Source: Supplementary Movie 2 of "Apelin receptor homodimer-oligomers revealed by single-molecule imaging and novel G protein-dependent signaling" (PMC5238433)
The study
The authors express tagged human apelin receptor (APJ), a G protein-coupled receptor, in cultured cells and use single-molecule imaging and energy-transfer assays to ask whether receptor molecules associate with one another, and what that does to signalling.

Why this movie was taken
It belongs to the part that follows single receptors over time on living cells. APJ carries one GFP at its C-terminus (green), so a spot's brightness reports how many receptors it contains. Expression is kept low so that spots can be told apart. The paper's APJ-GFP imaging uses transiently transfected Chinese hamster ovary (CHO) cells; the movie legend says only living cells and mentions no drug. Imaging is total internal reflection fluorescence (TIRF), which lights only a thin layer next to the coverslip. Single panel, 11 frames; the printed clock runs from 0 to 2.88 s, about three frames per second. Scale bar 25 µm. A small red box is drawn on the image; the legend does not explain it.

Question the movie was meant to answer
How do individual receptor spots behave over a few seconds, in position, brightness and relation to their neighbours?

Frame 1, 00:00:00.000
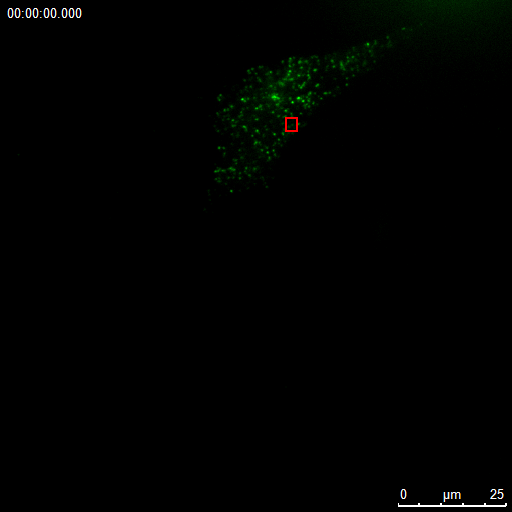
The apelin receptor, APJ, is a seven-helix G protein-coupled receptor in the plasma membrane. When apelin or Elabela binds outside, APJ activates mainly Gi inside, then recruits β-arrestin and can be internalised through clathrin-coated pits. Other GPCRs drift in the membrane at roughly 0.01–0.1 µm²/s and pair for anything from under 0.1 s to about 5 s (PMC5913388), so the experiment asks whether APJ molecules travel alone or share a spot, and for how long. With one GFP per receptor, two receptors should make a spot about twice as bright as one, although neighbours closer than about 0.25 µm merge optically without necessarily touching.

Here the adherent surface of one spread cell, about 50 µm long and reaching over 60 µm with its narrow process, carries around 200 resolvable APJ-GFP spots. Receptor is spread over the whole footprint, out to the margins and along the process. Spots differ several-fold in brightness, so they probably hold different receptor numbers, though depth in the TIRF field and GFP blinking also contribute. A brighter, hazy cluster in the central part may be crowded receptors or vesicles close beneath the membrane. The boxed patch, at the cell edge, holds two faint spots about 0.9 µm apart. No drug is mentioned, so this is presumably the basal state; motion and pairing cannot be judged from one frame.

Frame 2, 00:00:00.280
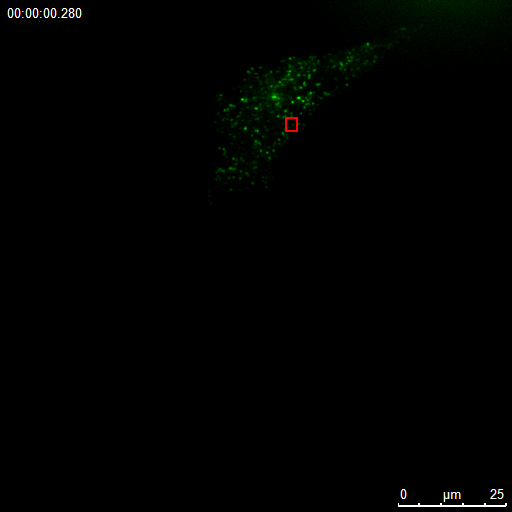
APJ receptors keep their overall arrangement over this 0.28 s, but the cell as a whole loses about 14% of its signal, and the lower cell body nearly a fifth. The out-of-focus glow beyond the process falls by a similar fraction, so GFP bleaching or weaker excitation is a likelier main cause than receptor leaving the membrane. The central cluster and several of the brightest spots beside it stay within roughly a spot's width. At the diffusion rates known for other GPCRs, a free receptor would shift only about 0.1–0.3 µm in this time, so staying put does not yet prove anchoring. These spots may be slow receptor groups, perhaps held in clathrin-coated pits or by the cortical actin mesh.

Many fainter spots shift, fade or appear, so they cannot be matched with confidence. A bright spot at the lower margin stays in place but loses about half its signal; blinking, bleaching, loss of a partner or movement away from the coverslip could each explain it. In the boxed patch the outer spot stays put while the inner one dims and lies about 1.2 µm away, so the two have not met. The cell outline is unchanged.

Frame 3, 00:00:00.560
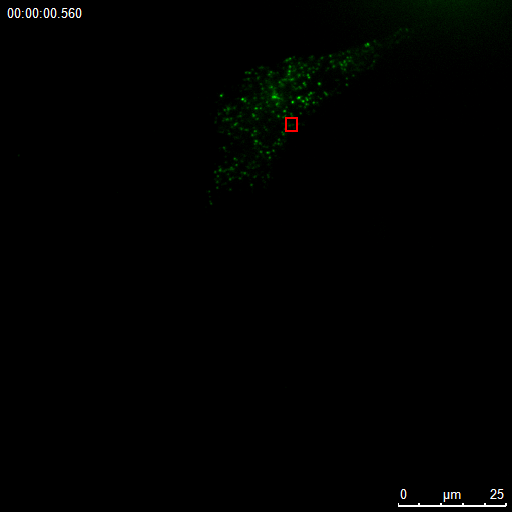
Individual APJ spots now gain as well as lose signal, while the brightest receptor groups stay put. At the margin opposite the box, and between the central cluster and the tapering process, weak signal with close neighbours or an elongated shape gives way to a compact, much brighter spot; the margin spot about doubles. Bleaching cannot brighten a spot, so receptors probably converged within the optical limit, GFP recovered from a dark state, or membrane or a vesicle moved deeper into the TIRF field. Convergence fits best, because the neighbours vanish while the total signal of each small region changes by less than a fifth, but one step cannot show binding. Signal at the sparse lower tip also rises, by some 80%. Several other spots in the cell body dim or vanish, so there is no general shift toward larger groups.

The central cluster and the bright group beside it have now held for 0.56 s, which makes slow or confined receptors more likely. In the box, the inner spot is bright again and has moved closer, to about 0.8 µm from the outer one. The two remain resolved and do not yet share a spot.

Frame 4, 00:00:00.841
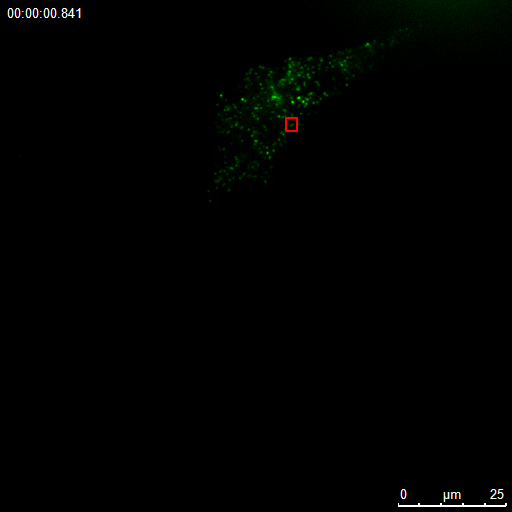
Two APJ spots in the boxed patch have now come together. The pair that was resolved at about 0.8 µm is replaced by one brighter, elongated spot. The outer receptor has hardly left the place it has held since the start, so the inner one did most of the approaching, leaving their centres about half a micrometre apart or less. A freely diffusing GPCR can cover such a distance in 0.28 s, so this is probably a diffusive encounter with a slower partner. Signal at the outer receptor's site rises to about 1.8 times its earlier level, as expected when a second receptor overlaps it. Whether they bind depends on how long they stay together.

Elsewhere, the bright spot that had formed between the central cluster and the tapering process is gone, with only dim spots around its site and about a quarter of the local signal lost. A brief encounter after which a receptor left fits this, as does GFP blinking, but a lasting complex now looks less likely there. The spot that brightened at the margin opposite the box persists. The central cluster and its bright neighbours still hold after 0.84 s, although one neighbour gains about a fifth in signal and shifts by about 0.1 µm.

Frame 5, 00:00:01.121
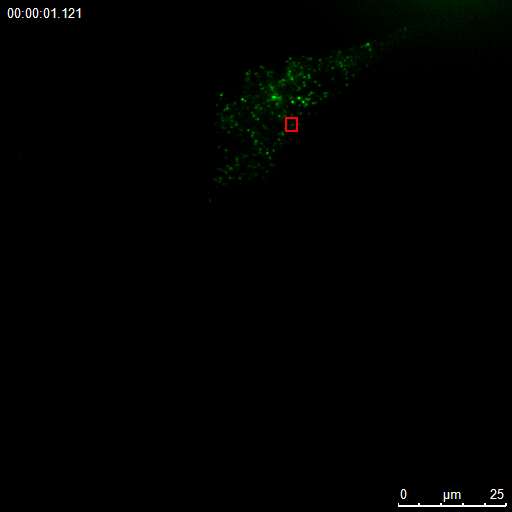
The two APJ signals that met in the boxed patch are still together, now as one compact spot instead of an elongated one. Their centres have therefore probably moved within the optical limit of about 0.25 µm. The joint spot sits where the outer receptor has been all along, so the inner receptor seems to have joined a partner that barely moves. The signal there remains about 1.7 times that of the outer receptor alone, which favours two receptors over a single one left visible. Brightness cannot say whether they touch: two receptors in the same small membrane domain would look the same.

At the sparse lower tip, one receptor spot weakens while another persists and some signal returns further out, so there is change but no net loss. Few neighbours are close enough to merge with there, so GFP blinking or small movements of the membrane in the TIRF field are likely causes. The central cluster and its bright neighbours stay put through 1.12 s, consistent with continued confinement.

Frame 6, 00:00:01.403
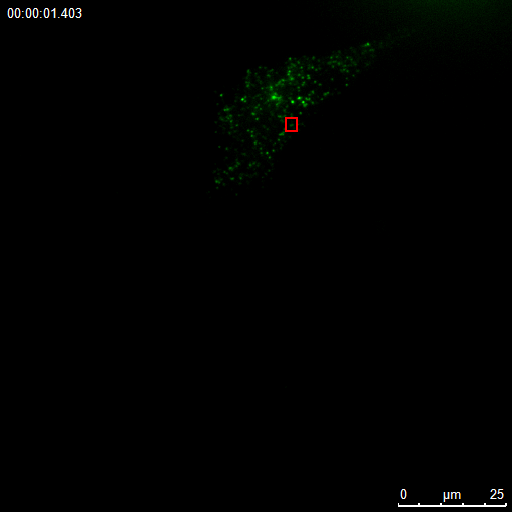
The two APJ signals in the boxed patch appear to be loosening. Their compact joint spot has become elongated again, toward the side from which the inner receptor came, as expected if the centres have moved a few tenths of a micrometre apart without fully separating. The signal stays at about 1.7 times that of the outer receptor alone, so two receptors remain the simplest reading, although movement during the exposure or a third faint receptor could also stretch the spot. The pair has now stayed close for about 0.56 s since first meeting. For comparison, unbound control proteins in CHO cells overlapped by chance for about 0.2 s and dopamine D2 receptor pairs lasted about 0.5 s (PMC5018964). A transient association fits, but two receptors wandering within one small membrane domain would look similar.

The three bright receptor groups beside the central cluster have moved by no more than about 0.1 µm in this step, less than free diffusion would typically give, so they are probably confined. A spot near the lower margin brightens, while the faint spots at the lower tip lose about three-quarters of their signal and are nearly gone, in contrast to their steady total just before.

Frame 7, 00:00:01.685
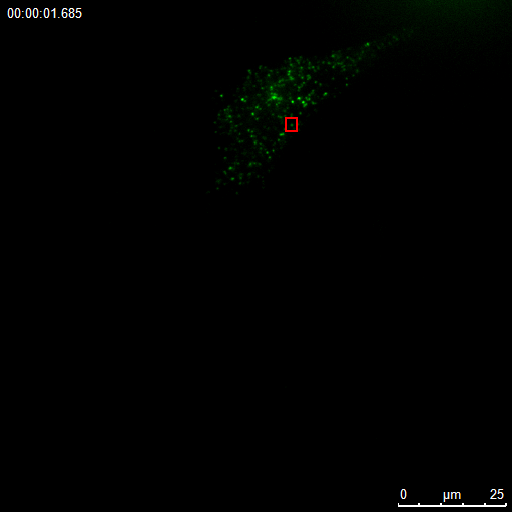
The two APJ signals in the boxed patch have drawn together again: the elongated spot is compact and round once more, with little net displacement. The loosening at 1.40 s was therefore not the start of a lasting separation. The joint spot is also at its brightest so far, about twice the signal of the outer receptor alone, which is what two superimposed receptors should give. They have stayed within a few tenths of a micrometre for about 0.84 s since meeting. Two unconnected free receptors would probably have drifted apart by now, so binding or shared confinement becomes more likely. GFP itself can weakly dimerise, especially on membranes (PMC6471090), so contact through the tag is a further possibility.

A similar change occurs at the cell margin toward the tapering process, where a short string of faint spots gives way to one brighter spot while the local total hardly changes, probably receptors converging. A spot in the cell body brightens in place, where GFP recovery or a receptor arriving is plausible. The three bright groups beside the central cluster remain fixed or nearly so, supporting confinement, while a spot near the lower margin that had just brightened fades again.

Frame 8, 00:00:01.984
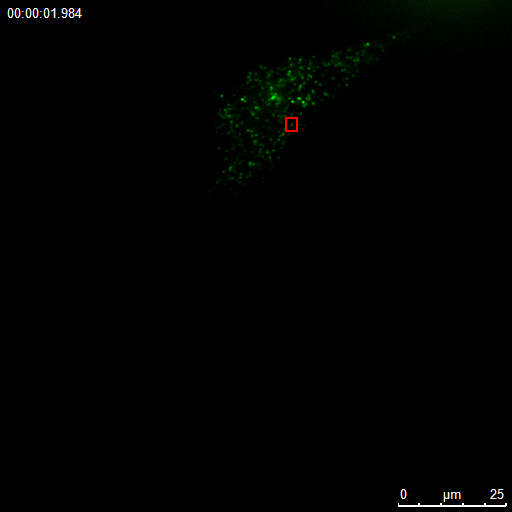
The APJ signal in the boxed patch weakens by about a fifth but stays within about a spot's width of its place. It is still about 1.6 times as bright as the outer receptor was alone, so both receptors are probably still there, close together for about 1.1 s since meeting. GFP blinking or a partner beginning to leave could explain the dip. No separate second spot of comparable brightness can be seen in the box, so a clean split is not shown.

At the margin toward the tapering process, the bright spot becomes dimmer and more spread out, as if receptors that had gathered there are moving apart, although GFP loss could contribute. One spot in the lower cell body fades while another nearby brightens by about 40%, and a spot toward the tip of the process brightens too. Signal summed over the cell rises by about 5%, so these losses are local, and the earlier overall dimming has paused. The central cluster and the bright groups beside it hold position within about a spot's width, suggesting confined receptors alongside a more changeable population.

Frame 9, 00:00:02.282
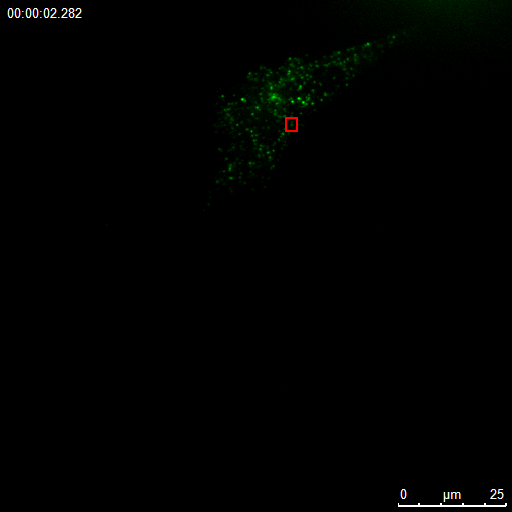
The two APJ signals in the boxed patch are probably loosening again. The compact spot has become elongated, with two centres about 0.7 µm apart. One lies where the slow outer receptor has been throughout; the other lies toward the bright groups, roughly at right angles to the line along which the inner receptor arrived. If it is the same partner, the receptors stayed within this distance for about 1.4 s since meeting, and it is leaving in a new direction, as a freely diffusing molecule can. A newly arrived receptor or one moving during the exposure could look similar.

The spot at the margin opposite the box, which had about doubled at 0.56 s, drops back to near its earlier brightness after a similar 1.4 s. A partner leaving fits, but no departing spot can be followed, so one GFP bleaching is equally possible. Faint spots reappear in a short string at the lower tip, so the loss there was at least partly reversible; GFP recovery, receptors diffusing in, or membrane settling toward the coverslip could explain it, bleaching alone cannot. Between the central cluster and the process, one spot brightens almost in place. The bright groups beside the cluster stay within about a spot's width.

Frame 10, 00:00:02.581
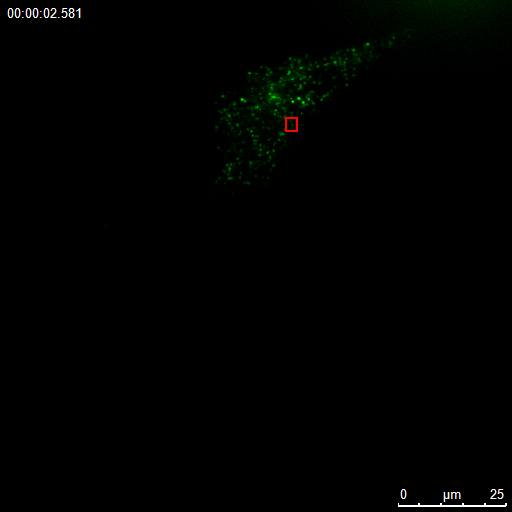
The two APJ signals in the boxed patch have probably come apart. The elongated spot gives way to two faint spots roughly 1.0 µm apart, clearly resolved. The slow outer receptor is still in place, and its signal has fallen close to the level it had before the encounter; the other spot has moved about half a micrometre further toward the bright groups. If these are the same receptors, they stayed together or nearly so for about 1.4 s, then separated. That fits a transient association, or shared confinement that ended, better than a permanent dimer. A newly arrived receptor replacing a lost partner remains possible, since 0.3 s sampling does not fix identity.

At the lower tip, the faint string that had just reappeared is largely gone again, which makes GFP blinking or membrane flickering through the TIRF field more likely there than steady loss of receptor. Two spots near the base of the process brighten strongly, while gains and losses in the lower cell body nearly balance. The bright groups beside the central cluster still hold, so confinement outlasts the pairing in the box.

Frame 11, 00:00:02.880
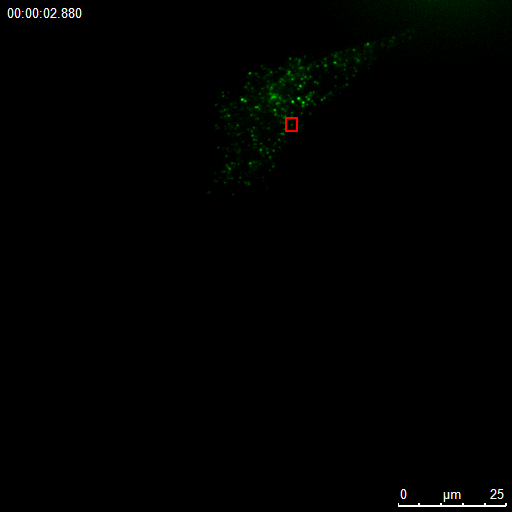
The separation of the two APJ signals in the boxed patch is probably sustained. The slow outer receptor remains as one compact spot near the middle, about 1.3 times its brightness before the encounter. The other signal now lies at the box border nearest the bright groups, some 1.3–1.5 µm away and partly hidden by the drawn outline. Its steps of about half a micrometre are within reach of a free GPCR, so it reads best as a mobile partner drifting off. A neighbour that wandered in, with the partner bleached, cannot be excluded. The sequence supports a transient encounter but does not establish molecular contact.

Elsewhere, a receptor spot between the central cluster and the process brightens almost in place, and signal returns where the lower tip joins the cell, though not further out. In the lower cell body some spots fade and others brighten. Two of the three bright groups beside the central cluster have stayed within about 0.2 µm for 2.88 s, consistent with lasting confinement, while the third has crept 0.3–0.4 µm. Over these seconds, APJ seems to form both stable, slow groups and a changeable population, although blinking and the roughly 0.3 s sampling leave individual identities uncertain.

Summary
APJ is a G protein-coupled receptor that signals mainly through Gi and can be internalised. Whether it works alone or in pairs depends on how its molecules move and meet in the membrane. Here around 200 resolvable APJ-GFP spots of unequal brightness cover the adherent surface of one cell, presumably without agonist. Two behaviours coexist from 0 to 2.88 s. A central cluster and bright groups beside it hold position: two wander by no more than 0.2 µm and a third creeps 0.3–0.4 µm, suggesting slow or confined receptors. Many fainter spots shift, fade or appear between frames, as expected of mobile receptors, GFP blinking or changing membrane height.

In the box, a slow outer receptor stays within a few tenths of a micrometre throughout. A second spot, 0.8–1.2 µm away at first, joins it at 0.84 s, overlaps it with some loosening until 1.98 s, is about 0.7 µm away at 2.28 s and 1.0 µm at 2.58 s, and lies near the box border at 2.88 s. Signal over the whole cell falls by about a quarter, mostly in the first 1.4 s, and the out-of-focus glow falls similarly, so bleaching or weaker excitation probably underlies the general loss. The cell outline barely changes.

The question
The movie answers it partly. Position: about 85% of the brightest third of spots are found again within 0.35 µm in the next frame, against half of the faintest third and about 12% expected by chance. Brightness rises as well as falls, so bleaching alone cannot explain it. As for neighbours, signal at the slow boxed receptor is about 1.6–2 times its solo level from 0.84 to 1.98 s and falls back to 1.1–1.3 times after separation, as expected if two receptors overlapped. The roughly 1.4 s of proximity exceeds the 0.2 s chance overlap of a monomeric control in CHO cells and the 0.5 s of dopamine D2 receptor pairs (PMC5018964), but this is one chosen event in another imaging set-up. It favours transient pairing, yet shared confinement, blinking, replacement by another receptor or weak GFP self-association (PMC6471090) remain possible. The movie does not establish dimers, their usual lifetime or any effect on signalling.

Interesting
1. The bright groups beside the central cluster stay almost fixed for 2.88 s and keep or gain signal while the cell average falls, although their peaks reach the display maximum. They could be receptors in clathrin-coated pits, actin-bounded domains or docked vesicles. Their low mobility is fairly certain, its cause is not. Imaging labelled clathrin alongside APJ, and separately disrupting actin, would test this.

2. Signal at the sparse lower tip rises at 0.56 s, is nearly gone by 1.40 s, returns at 2.28 s, is largely gone at 2.58 s and returns only at the tip's base at 2.88 s. The membrane may flicker through the TIRF field, receptors may come and go, or GFP may blink. I am moderately sure of the flicker, unsure of its cause. A second-colour membrane marker would show height changes, and fixed cells would isolate blinking.

3. The boxed encounter joins a mobile receptor to one that barely moves, and the mobile one appears to leave in a new direction. The slow partner, or the domain holding it, may act as a brief capture site. Confidence is moderate for the approach and overlap, lower for the identity of the departing spot. Only about 5% of comparable spots elsewhere showed a sustained rise this large, and one, at the opposite margin, doubled for about 1.4 s. Faster two-colour tracking, with a monomeric membrane protein as control, could separate binding from confinement.

